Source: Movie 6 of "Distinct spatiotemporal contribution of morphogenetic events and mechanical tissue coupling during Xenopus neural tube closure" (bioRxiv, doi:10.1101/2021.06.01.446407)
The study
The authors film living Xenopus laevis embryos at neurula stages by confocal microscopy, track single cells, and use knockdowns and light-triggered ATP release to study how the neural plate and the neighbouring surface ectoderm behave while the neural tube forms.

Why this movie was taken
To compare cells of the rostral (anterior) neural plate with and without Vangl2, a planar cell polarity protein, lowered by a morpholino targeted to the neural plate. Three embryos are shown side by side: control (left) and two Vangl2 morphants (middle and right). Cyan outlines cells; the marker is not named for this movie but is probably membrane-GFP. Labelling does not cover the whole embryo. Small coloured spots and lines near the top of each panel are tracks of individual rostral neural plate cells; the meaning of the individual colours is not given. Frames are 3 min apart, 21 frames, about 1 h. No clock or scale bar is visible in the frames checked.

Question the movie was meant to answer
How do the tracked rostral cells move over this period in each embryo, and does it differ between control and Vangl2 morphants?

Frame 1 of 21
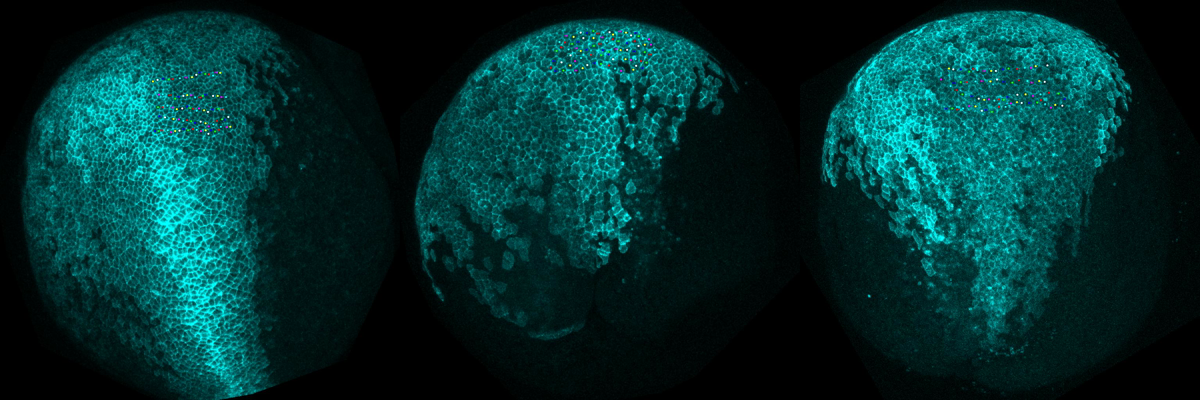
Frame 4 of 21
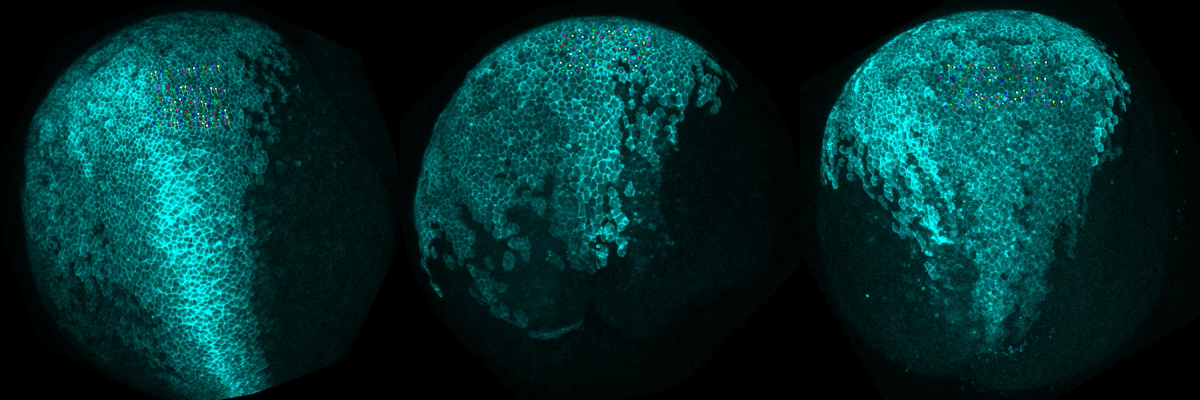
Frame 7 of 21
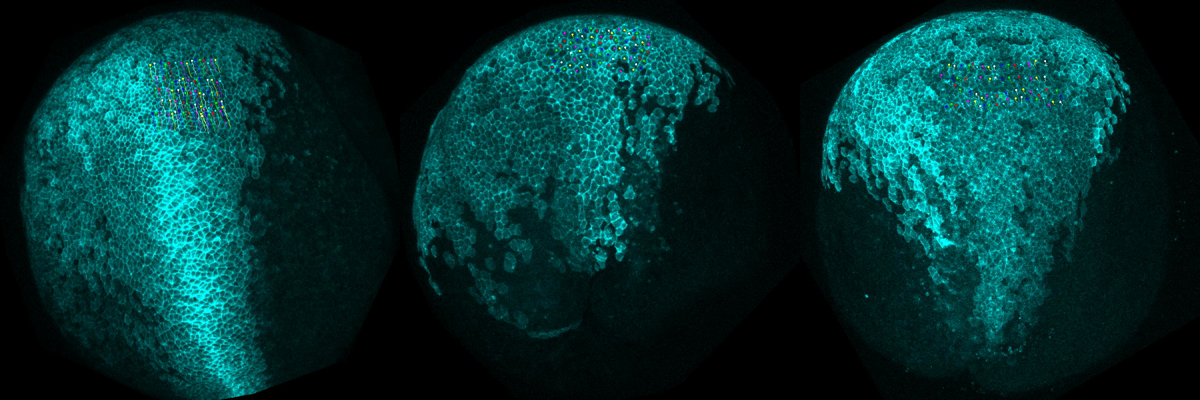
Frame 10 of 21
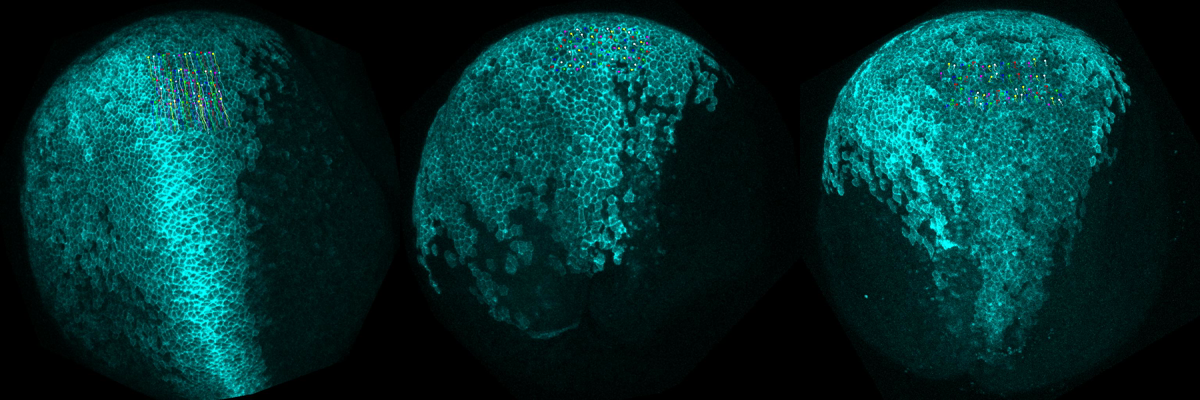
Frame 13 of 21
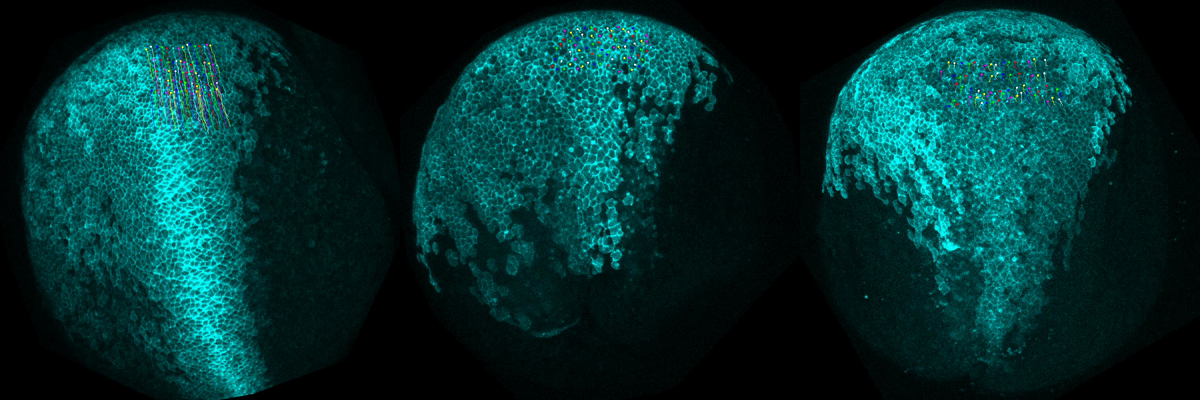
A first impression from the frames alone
Morphant plates still lengthen, but the stationary end is switched from caudal to rostral. In the control, the rostral block travels far headward while the tail end of the plate stays almost still. In both morphants, the rostral block stays almost in place while caudal midline cells move tailward. Extension therefore seems reduced and redirected rather than lost. Expressing distances in cell diameters may understate the morphants' extension, because their midline cells look larger. Inference: Vangl2 loss might change where the plate is anchored or which end resists, for example through a stiffer rostral boundary, a softer caudal end or residual mesoderm extension, as well as how much the plate intercalates. The still point depends on the reference frame, so embryo roll or registration could contribute. Axial strain does not have this problem.

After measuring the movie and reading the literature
Vangl2-depleted plates still lengthen, but headward advance fails
In the two Vangl2-depleted frog embryos shown, the neural plate still narrows and lengthens over an hour with its tail part moving tailward, but a normal embryo in another movie extends at both ends, so what the morphants clearly lack is the headward advance rather than showing a true swap of the fixed end.

Needed but not possible here: 3D strain, yolk-side landmarks to remove roll, and stage matching. The claim below is limited to two morphants, one of which is also the Movie 5 morphant.

In a normal frog neurula the back of the neural plate narrows and lengthens while the head part slides forward. The authors conclude that without Vangl2 the caudal plate does not elongate and the head part is not displaced (Fig. 3E). The first reader saw the morphant plate still lengthening, with its tail moving instead of its head.

The movement is there. In one hour the control rostral midline goes 40-56 px headward and its lower visible edge shifts 6 px or less. In 2 of 2 morphants the rostral block moves 10 px or less and caudal midline cells move about 20 and 36 px tailward. Tracking controls and kymographs support this. Local stretch, which translation cannot create, shows narrowing with lengthening in both: 1.09-1.20 in morphant 1, 1.18-1.35 in morphant 2, 1.24-1.42 in control. Over the whole tracked length, however, morphant 1 lengthens only 6%, against 20-22% and 23-26% for morphant 2 and control.

The idea of a switched end does not hold as stated. In Movie 1, a normal embryo with its caudal tip in view, 15 of 15 of the most caudal nuclei kept moved tailward while rostral nuclei moved headward, and the authors' own displacement maps draw this. Normal plates thus extend both ways. The Movie 6 control looks fixed at its tail partly because of view and roll: after a best-fit rotation is removed, control and morphant 2 both extend both ways, though that fit is not unique. Morphant 1 was also aligned differently from Movie 5, with a 12 px headward shift and 3 degrees of rotation; in Movie 5 its rostral cells move 6-13 px tailward. So its still rostral block is partly an alignment product. The lost headward advance survives in both alignments.

Against a pure viewing effect, the Shroom3 embryo, with its caudal edge in view, moves headward with little caudal motion. What remains is a reduced headward share in 2 of 2 morphants. Its cause is untested. Residual convergent extension, a blastopore still open (a slit is visible in morphant 1) and continuing mesoderm extension, reported as normal after plate knockdown, are all compatible. Changed anchoring has no direct evidence.

The published version reports unchanged length of posterior cells next to the anterior plate, not tissue strain. What is left as new is small: residual tissue-level extension in two morphants, which qualifies 'does not elongate' but does not show a changed anchor.

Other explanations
1. Roll and panel alignment as the main cause (about 25%; they certainly contribute). For: a check derotation, a check re-alignment. Against: the known re-alignment moves morphant 1 headward, so it understates its tailward motion and makes its rostral block look still; it cannot create the tailward motion.
2. Genuine change of anchoring, stiffer rostral boundary or softer caudal end (about 10%). For: a much smaller headward share in 2 of 2 morphants. Against: tailward motion is normal in Movie 1; no mechanical data.
3. Open blastopore or continuing mesoderm extension draws the caudal plate tailward (about 25%, can coexist with the best account). For: slit in morphant 1, slowing at the plate end, normal somitic mesoderm extension after plate knockdown. Against: deep tissue not visible; Shroom3 embryo with a lip-like edge does not do it.
4. Stage mismatch (contributor, about 20%): morphant 1 starts 9 frames (27 min) into Movie 5, control at its start. Against: the tailward motion is also present in Movie 5 frames 1-21.
5. Tracking or display noise (<2%): checks.

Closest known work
Nearest, opened: PMC9340557, the published version. Same: headward movement blocked in Vangl2 morphants and reported to need posterior CE; adds explants, wounds and PIV. It reports unchanged AP length of posterior cells next to the anterior tissue, which is cell length, not tissue strain. Its figures were not opened. Left as new: measured tissue-level narrowing and lengthening in 2 morphants, directed tailward in image coordinates.
Opened: PMC9868421, same laboratory: somitic mesoderm convergent extension unchanged in Vangl2 neural plate morphants (fixed sections); a possible driver, no AP flow.
Abstract only: PMC5896886 (convergence forces close the blastopore and elongate the axis), PMC8325942 (blastopore lip as PCP source), PMC10177618 (axolotl: plate extension pushes posterior plate-derived mesoderm posteriorly, so tailward output is known).

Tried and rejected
Narrowed after the check: 'stationary end switched' as a morphant-specific change, because a normal embryo also moves tailward caudally and Fig. 1F and Suppl. Fig. 3B plot this. Automatic disc fits were unstable and replaced by three hand-set discs. SIFT unavailable, replaced by template matching. First Movie 5 flow run returned nothing, repeated. Flow at the morphant caudal limb (round-trip error 1.5-6 px, or locked on stationary dots) was not used for claims. Movie 1 tracks over 40 intervals kept only 60 of 350 nuclei and the caudal groups became mixed (5 of 7 and 1 of 3 tailward), so the 20-interval result is the main one. Cell size was not measured.

